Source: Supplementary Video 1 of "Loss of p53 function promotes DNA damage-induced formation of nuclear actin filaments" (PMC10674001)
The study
The authors use cultured cells, mainly MCF-7 human breast cancer cells, to ask whether the tumour suppressor p53 affects how actin is organised in the nucleus after treatment with DNA-damaging drugs.

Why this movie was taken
It tests the nature of the structures labelled by the nuclear actin probe. The cells are MCF-7 expressing p53 shRNA (p53 knockdown), transfected with nAC-GFP (green), a GFP-tagged anti-actin nanobody carrying a nuclear localization signal, so it reports nuclear actin. They were treated with doxorubicin (1 μg/mL) for 16 h, then incubated with mycalolide B (1 μM), an actin-depolymerizing agent, and filmed by time-lapse confocal microscopy. Single panel, one nucleus. The printed clock runs from 00:00 to 24:30, read as min:s, over 148 frames (about 10 s apart); the paper describes a 20 min incubation. The exact moment of drug addition relative to the clock and the scale are not given.

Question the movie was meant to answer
Does the pattern or brightness of the nuclear nAC-GFP signal change during exposure to mycalolide B, and if so, how and when?

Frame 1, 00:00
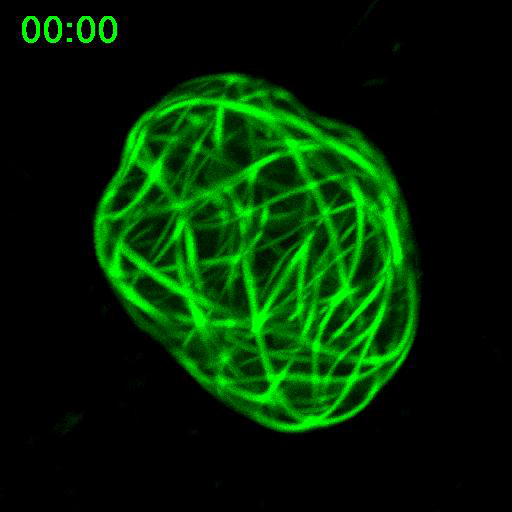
This nucleus contains an extensive actin network, apparently still intact against mycalolide B. Actin enters nuclei through importin-9, classically thought to act together with cofilin, although recent binding data argue that cofilin competes with the importin for actin (PMC12860355); it leaves with profilin through exportin-6. In most somatic nuclei it is largely monomers or short polymers, with longer filaments assembling transiently, for example through formins after serum stimulation or through Formin-2 and Spire after DNA damage (PMC4577826). Here the cell has lost most of its p53 and spent 16 h in doxorubicin, which traps topoisomerase II on DNA and causes double-strand breaks.

The nAC-GFP nanobody lights up long cables that cross the nucleus, meet at bright nodes and curve along its edge, as if bent by the envelope. Their thickness suggests bundles rather than single filaments. The dim spaces between them imply that much of the probe is concentrated on these structures, with a smaller diffuse pool; the nanobody binds monomeric as well as filamentous actin (PMC6675784). Only faint streaks lie outside, fitting the probe's nuclear localization signal. Stable expression of this probe is reported not to induce filaments in quiescent cells (PMC6675784), but a transfected, drug-treated cell may differ, and one frame cannot separate its contribution from that of doxorubicin or p53 loss.

Mycalolide B severs F-actin and sequesters monomers. If the cables are polymerized actin that the drug can reach, they should fragment or thin, releasing probe into a diffuse nuclear pool; resistant cables would suggest strong stabilization or poor drug access.

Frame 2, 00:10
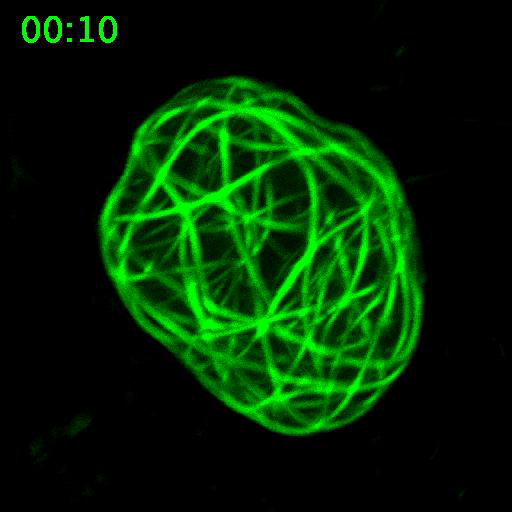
The nuclear actin network stays polymerized, and its sudden new look most likely shows another layer of the same scaffold rather than moving cables. The lower central node persists, while a thick arch, a strong junction left of centre and a cable that descends from the upper right and bends toward the node all become prominent at once. Cables across the whole nucleus exchange brightness within one 10 s interval, whereas the outline stays the same apart from a small shift of the nucleus as a whole. Crosslinked bundles could hardly re-route everywhere that quickly without deforming the nucleus, so a jump of the optical section is the simpler reading; zippering or tension release at a few junctions cannot be excluded.

There is no widespread fragmentation and no rise in diffuse nAC-GFP, so mycalolide B has no clear depolymerizing effect yet. It may still be entering the cell and nucleus.

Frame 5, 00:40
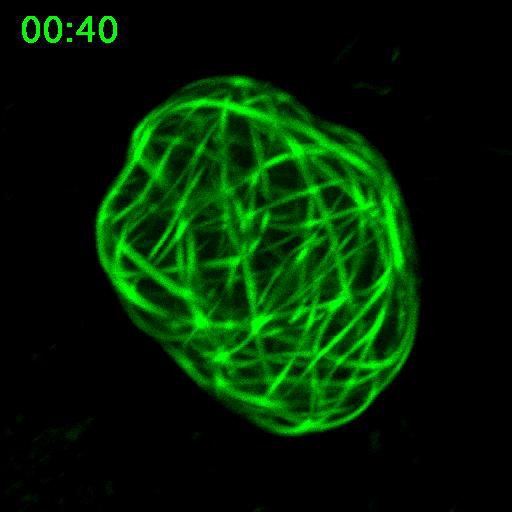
The nuclear actin network remains polymerized, and by 00:20 it has returned to nearly the layout it showed at 00:00. The thick arch and the junction left of centre, prominent at 00:10, have dropped out again, and the thinner, straighter bundles of the first frame are back with the same crossings. So complete a reversal rules out growth, severing or a lasting loss of tension as the cause and points to a brief jump of the optical section, perhaps from disturbance of the dish. From 00:20 to 00:40 the bundles hold their courses, with only a gradual further change that fits slow focus drift.

Severing by mycalolide B would be expected to leave fragments and free probe, yet the bundles are long, some join the persisting lower central node, and the gaps between them do not fill with diffuse nAC-GFP. The steadiness suggests a crosslinked, slowly moving scaffold spread over several depths. The cables still curve along the envelope and the nucleus keeps its shape, so there is no clear depolymerization yet.

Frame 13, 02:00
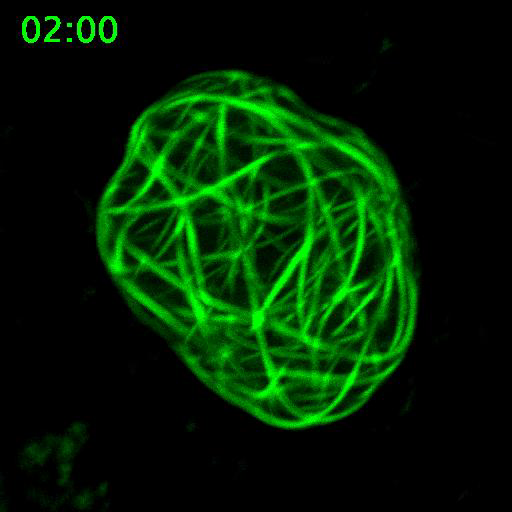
The nuclear actin network stays polymerized, and what looks like rebuilding is best read as existing cables returning to the optical section. Most of the change comes between 00:40 and 00:50, when a bundle across the upper left becomes continuous. Cable courses then largely hold until 01:50, apart from a slight reversal at 01:20. By 02:00 the junction left of centre, seen briefly at 00:10, has reappeared, and a cable from the upper right again bends into the lower central node. New assembly would be unlikely to recreate the same layout, so this supports a layered scaffold that the focus moves through.

A patch outside the nucleus sharpens over the same period, which also fits a focus shift; its identity is unknown, and it is not good evidence that probe is leaking out. The cables remain long, with no spreading diffuse nAC-GFP between them, so mycalolide B, if already present, has not visibly dismantled the scaffold.

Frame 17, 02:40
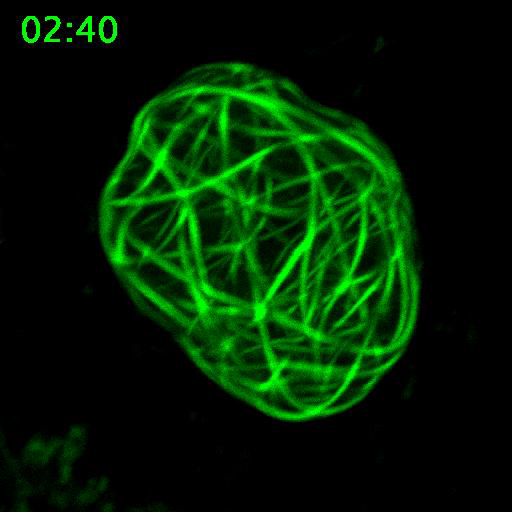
The nuclear actin scaffold is unchanged between 02:00 and 02:40, with the long cable across the upper left, its junction left of centre and the lower central node keeping the same connections. At 02:10 that cable loses its left half and the junction vanishes, but both are back by 02:20 with the same branches. Filaments could hardly disassemble and rebuild that exact layout in 10 s, so this is another brief focus shift, and it strengthens that reading of the earlier jumps.

The cables' fixed geometry suggests crosslinked bundles anchored to one another or to the envelope, though subunits could still exchange within them unseen. Latrunculin acts mainly by sequestering monomers and so depends on filament turnover, whereas mycalolide B also severs filaments directly, so slow turnover alone should not protect these bundles. With no cable breaks and no rise in diffuse nAC-GFP, the drug has probably not yet reached an effective nuclear concentration, or bundling or bound nanobody shields the filaments.

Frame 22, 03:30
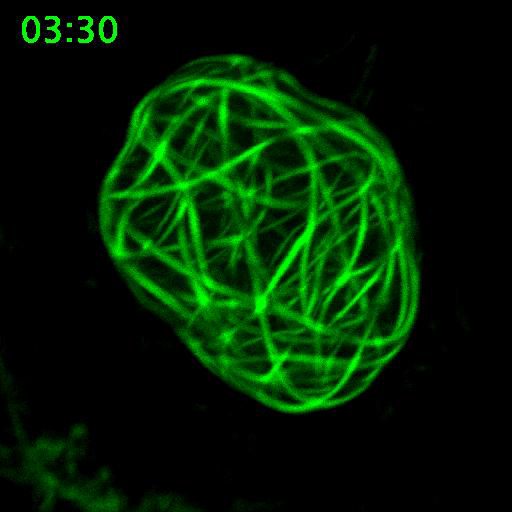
The nuclear actin scaffold stays intact from 02:40 to 03:30. The cable across the upper nucleus, the junction left of centre and the lower central node keep their connections, and even thin side branches persist. The nucleus and the material outside it share a small shift in one direction, so the field has probably drifted and the nucleus has not migrated. Some cables dim around 03:00 to 03:10 and recover by 03:20, too reversibly for filament loss.

The extranuclear patch brightens and broadens, gains a thin straight edge on its outer side, and from about 03:10 begins to creep toward the nucleus in addition to the shared drift. A faint streak also lengthens beside the upper right of the nucleus. These could be cytoplasmic or neighbouring-cell actin bound by a little non-nuclear probe and partly coming into focus, but their identity is unproven. If the patch is actin at a cell margin, the creep could be ordinary edge movement or a first cytoplasmic response to mycalolide B, which should meet the cytoplasm before the nucleus.

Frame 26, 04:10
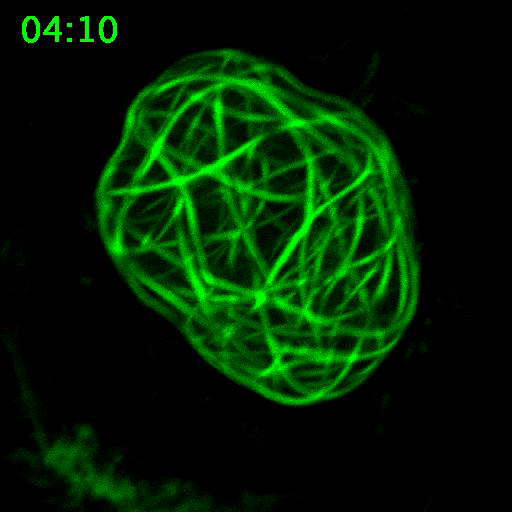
The nuclear actin scaffold remains polymerized through 04:10, and its apparent rewiring reveals a layered, three-dimensional network. By 03:40 a straight branch from the right starts to show; it weakens at 03:50 and brightens sharply at 04:00. Over the same sequence the fuzzy cluster near the centre gives way to thin straight cables, and a bundle across the left fades. This back-and-forth again fits the focus moving between layers better than filaments growing and breaking.

The branch meets the descending cable exactly at its bend and nearly lines up with the arm into the lower node, so what earlier notes called one bending cable is probably a Y-junction of two bundles, perhaps crosslinked or zippered together. The lower node persists throughout.

Outside, the patch and its thin edge travel steadily toward the nucleus while the nucleus barely moves sideways, and short pointed processes trail on the far side. If this is a cell margin, the pattern resembles an edge retracting and leaving fibres behind, though mycalolide B need not be the cause.

Cables stay long and sharp with dark gaps, so the drug still shows no detectable severing or release of nAC-GFP in the nucleus.

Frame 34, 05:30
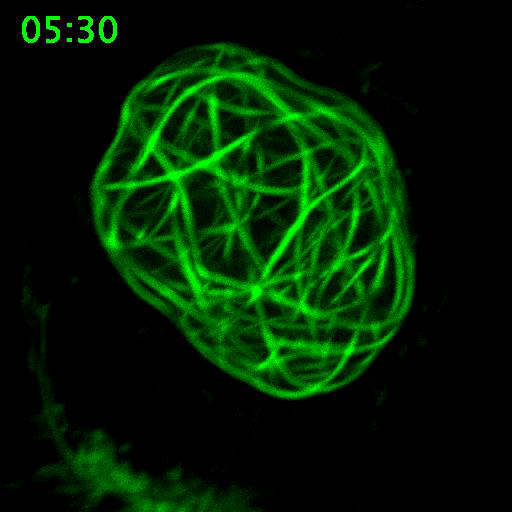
The nuclear actin scaffold stays polymerized while the material outside the nucleus continues its independent movement and then slows. From 04:10 to 05:30 the upper arch, the junction left of centre, the Y-junction and the lower node keep their connections, and even the fine branches of the central cluster remain. A brief rearrangement at 04:40 has reversed by 04:50, again fitting focus.

Outside, the patch and its thin strand keep moving inward, while the nucleus shifts slightly the other way, and most of that travel is over by about 05:10. The patch keeps its texture and its trailing processes as it moves, so neither stage drift nor a focus change alone explains it. If this is the cell's own margin, it could be retracting as mycalolide B weakens cortical actin and adhesions; in HeLa cells the related mycalolide A makes filopodia retract within minutes (PMC6525181). A neighbouring cell or ordinary edge movement fits equally well.

Without severed cables or rising diffuse nAC-GFP, any cytoplasmic effect has not visibly reached the nuclear bundles.

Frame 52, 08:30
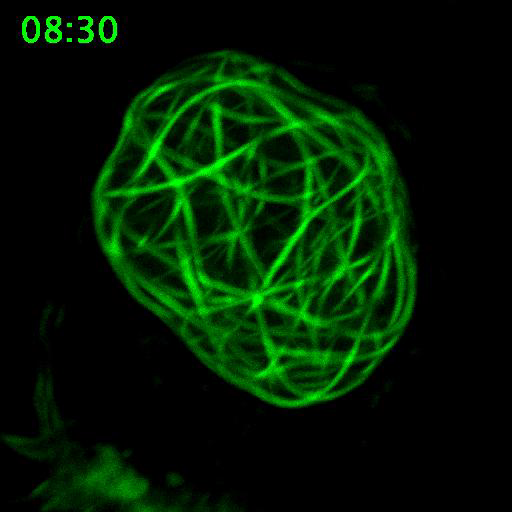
The nuclear actin scaffold withstands another three minutes without visible dismantling. The upper arch, the junction left of centre, the Y-junction and the lower node keep their connections, and even the short spokes of the central cluster survive. Severing should show first in such thin bundles, so effective drug activity in the nucleus still looks unlikely unless crosslinking holds cut filaments in place. Cables dim slightly by 08:30, but the spaces between them grow darker too, as bleaching would do; filament loss should have brightened them.

Outside, the material reorganizes gradually: the thin strand resolves into separate, shorter fibres, the patch becomes smoother, and the pointed processes on its far side, already present earlier, grow clearer. Its inward movement has stopped. Processes left on the outer side are what a retracting edge would leave attached, so an earlier retraction remains plausible if this is actin at a cell margin; ordinary edge remodelling, partial disruption by mycalolide B or a focus change could also contribute.

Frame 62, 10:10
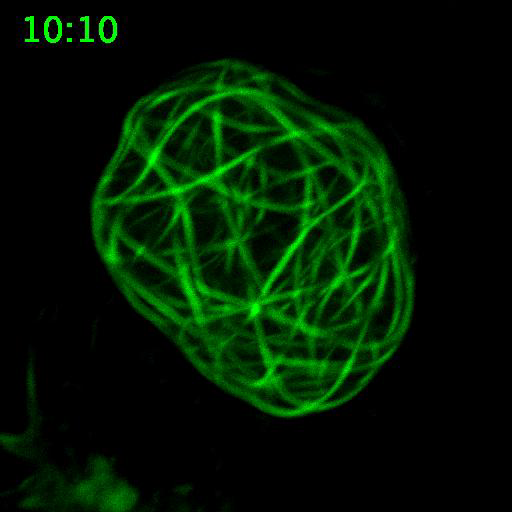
The nuclear actin scaffold remains polymerized and connected through 10:10, while the material outside the nucleus keeps reorganizing. The upper arch, the junction left of centre, the Y-junction and the lower node hold together, and the fine spokes of the central cluster are still there. A switch in cable pattern at 09:20 reverses by 09:40, again fitting focus. The arch's left limb can now be followed further toward the envelope, and a cable from the left margin runs more continuously inward; both are probably existing bundles entering the section. Without breaks or a diffuse nAC-GFP rise, mycalolide B shows no clear nuclear effect.

Outside, paired fibres give way to a single spike and the patch's fringe shrinks. Nucleus and patch shift in the same direction, so drift accounts for part of this, but not for the changed shape. If this is cell-margin actin, bundling, retraction or early disassembly by mycalolide B are all possible, so it cannot yet show that the drug is active.

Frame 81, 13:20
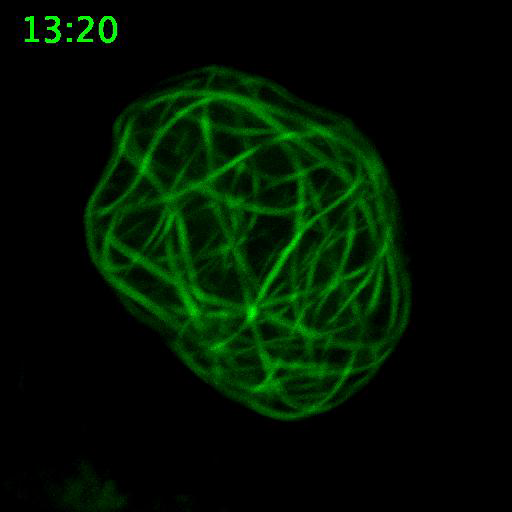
The nuclear actin scaffold may be starting to yield to mycalolide B. Its cables had been dimming slowly together with the spaces between them, as bleaching would do; now they dim faster, losing nearly 30% between 10:20 and 13:20, while from about 11:00 a faint nAC-GFP haze builds in those spaces. Bleaching alone would dim the cables without adding haze. Filaments that lose subunits throughout a bundle could do both, releasing probe while crosslinkers preserve the bundle's course. Defocus could also blur and dim them, so this is a first hint rather than proof.

The layout survives: the upper arch, Y-junction and lower node stay connected, although the cable running left from the left-of-centre junction fades and the central spokes grow fainter. The envelope becomes slightly more indented at the upper and lower left, perhaps because its mechanical support is changing.

Outside, the spike fades by 11:40 and is almost gone by 12:50, while the patch shrinks and loses about two thirds of its peak brightness, far more than the nuclear cables. If this is actin, its faster loss fits a drug that acts in the cytoplasm before the nucleus, but a focus shift remains possible.

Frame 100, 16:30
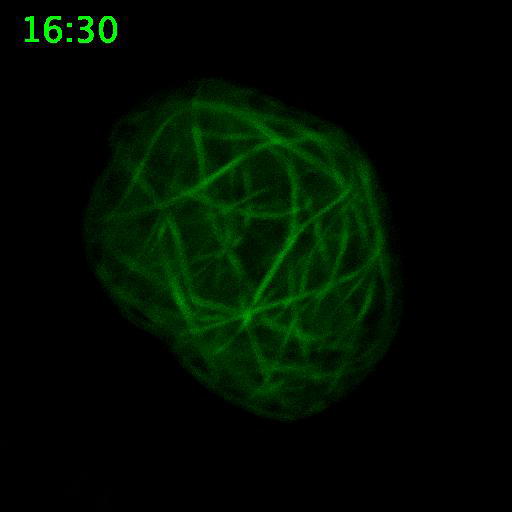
The nuclear actin scaffold is now probably depolymerizing, strengthening the first hint at 13:20. Its cables fade progressively, most steeply after 15:00, while nAC-GFP haze fills the spaces between them out to the nuclear margin. Bleaching cannot add haze, and defocus alone fits poorly because the Y-junction and its arm into the lower node stay narrow and well defined. Mycalolide B is probably removing subunits along whole bundles, releasing probe into the nucleoplasm.

Loss is uneven. Cables along the left and upper-left envelope nearly disappear, while the diagonal bundle, the Y-junction and the lower node persist. Thicker or more crosslinked bundles may simply last longer, although a focus shift could also hide the margin; a straight bundle sharpening through the lower node suggests some shift. The cables thin and fade without obvious breaks, so crosslinkers may hold severed pieces in line.

Outside, the patch is almost gone by 15:30, compatible with earlier cytoplasmic disassembly if it was actin. The nucleus does not collapse, but its section shrinks by about 8% in area as the cables fade, with the upper margin drawing in most. The cables may have been helping to hold the envelope out, or lost cytoplasmic tension may be letting the nucleus round up; some focus change could contribute.

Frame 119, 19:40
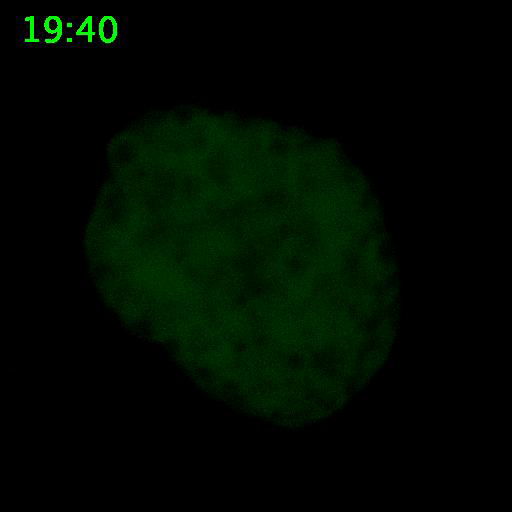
The nuclear actin scaffold has now depolymerized. Loss accelerates after 17:00: by 18:00 only faint lines remain, by 18:40 just traces of the diagonal bundle and the Y-junction's arm, and by about 18:50 no cable is resolved. nAC-GFP haze spreads through the nucleus as they fade, and 50 s later no cables have returned, so defocus or bleaching cannot explain the change. The cables mostly fade in place without visible drifting pieces, although one central cable seems to lose its link to the lower node first, consistent with mycalolide B severing filaments below resolution and sequestering their subunits. The earlier persistence therefore probably reflected delayed drug exposure, with neither bound nanobody nor crosslinking giving lasting protection.

The freed probe stays nuclear, fitting its localization signal and an intact envelope. It looks dim because it is spread through the volume, with some bleaching possible; dark patches are probably nucleoli or dense chromatin excluding it.

The nuclear section loses roughly another 5% of its area and then steadies once the cables are gone. The margin comes closer to the lower node on most sides, most at the top where the arch had curved, while the surviving junctions stay sharp and keep nearly the same spacing until about 18:00. This favours real shrinkage at the rim, although a focus shift could contribute.

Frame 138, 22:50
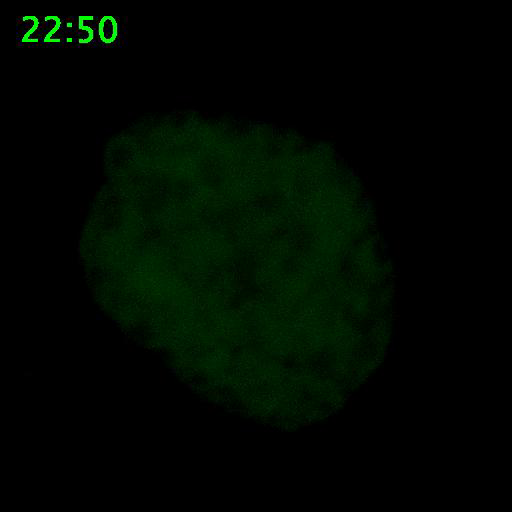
The nuclear actin stays depolymerized, and no cable, node or short rod reforms between 19:40 and 22:50. Mycalolide B caps filament ends and holds severed subunits as inactive monomers, so continued exposure would block reassembly. Oligomers too small to resolve could remain in the haze.

The nAC-GFP haze keeps its mottled pattern, with the same main dark patches in place as the nucleus drifts slightly as a whole. Freed probe should cross a nucleus within seconds, so a pattern lasting minutes probably reflects slow-moving structures that exclude it. Many patches are small and irregular, which suits dense chromatin better than nucleoli, although there is no DNA marker.

The haze dims slowly and rather evenly, with no signal gathering outside. Bleaching explains this most simply; slight defocus or export diluted into the cytoplasm is possible. The outline changes little beyond the drift, so the nucleus has not collapsed after losing its cables, and presumably lamina and chromatin support it.

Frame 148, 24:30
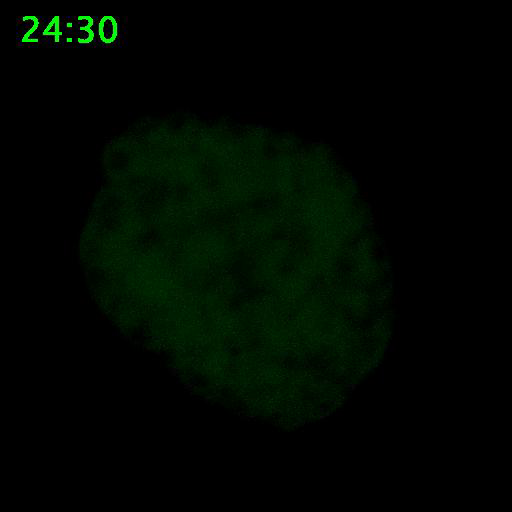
The nuclear actin remains depolymerized to the end of the movie, with no cable or node re-forming in the last 100 s. The nAC-GFP haze dims only slightly and keeps its dark patches, including a small round one beside the upper-left envelope. This again suggests that slow-moving chromatin or nuclear bodies exclude the probe.

Cable loss within minutes, after a long lag and without recovery, strongly supports the cables having been polymerized actin sensitive to mycalolide B. The lag may reflect slow drug delivery or late addition; in HeLa cells the related mycalolide A disrupts cytoplasmic actin within a few minutes (PMC6525181). Without a known addition time it could also include slow disassembly of bundled filaments. The result does not show whether doxorubicin, p53 loss or the nanobody built them.

The nanobody binds monomeric as well as filamentous actin (PMC6675784), but its localization signal would keep free nanobody nuclear too, so the haze cannot tell whether the actin subunits themselves stayed inside.

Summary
Nuclear actin normally exists mostly as monomers or short polymers, but this p53-depleted, doxorubicin-treated MCF-7 nucleus holds long cables joined at nodes and curved along the envelope. Their apparent thickness suggests bundles, probably crosslinked. From 00:00 to about 10:10 the network keeps its layout; its abrupt rearrangements reverse, so they are best read as shifts between layers of a three-dimensional scaffold. Cables and the spaces between them dim slowly together over this time, as bleaching would do. Outside the nucleus, a patch that may be a cell margin moves inward between about 03:10 and 05:10, then fades from about 08:00 and is almost gone by 15:30. From about 10:40 the cables dim faster, and from about 11:00 nAC-GFP haze builds between them. By 16:30 cables along the left envelope have nearly vanished, while the Y-junction and lower node persist. Loss speeds up after 17:00, and by about 18:50 no cable is resolved. The nuclear section shrinks as the cables go. The probe remains as a dim, mottled nuclear haze to 24:30, without regrowth. Mycalolide B, which severs filaments and sequesters their subunits, explains this sequence best.

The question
Yes, both pattern and brightness change. The nAC-GFP cables persist through 10:10 (compare 00:10, 04:10 and 05:30), lose brightness to a growing haze from about 11:00, are partly lost by 16:30 and are unresolvable by about 18:50. What remains is diffuse, and 24:30 shows no recovery.

The movie answers clearly what changed and when on the printed clock. It answers the cause only in part. Gain of haze with lasting cable loss strongly supports polymerized actin sensitive to mycalolide B, but there is no vehicle-treated control, and bleaching and focus affect brightness. Without a known addition time, the lag cannot be interpreted. The movie does not test whether p53 loss, doxorubicin or the nanobody built the cables, although stable expression of this probe is reported not to induce filaments in quiescent cells (PMC6675784).

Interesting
First, cables along the left envelope fade before the Y-junction and lower node (16:30). Central bundles may be thicker or more crosslinked. Confidence is moderate, because focus could hide the margin. Z-stacks during treatment, with tagged crosslinkers such as alpha-actinin or filamin, would test it.

Second, the nuclear section becomes about 15% smaller in area between 10:10 and 19:40, nearly all of it while the cables disappear, and then nearly levels off. Both axes shorten, the long one by about 6% and the short one by about 9%, and the upper margin draws in most. Cables may push the envelope outward, or lost cytoplasmic tension may let the nucleus round up. Confidence is moderate from one section: the junctions inside stay sharp while the rim moves in, but volume was not measured. Volume imaging with a lamin marker, comparing nuclei with and without cables, would help.

Third, dark patches stay in the haze for minutes (19:40 to 24:30), suggesting chromatin or nuclear bodies that exclude the probe. Confidence is fairly high for exclusion and low for identity. DNA and nucleolar markers, with free nuclear GFP as a control, would identify them.

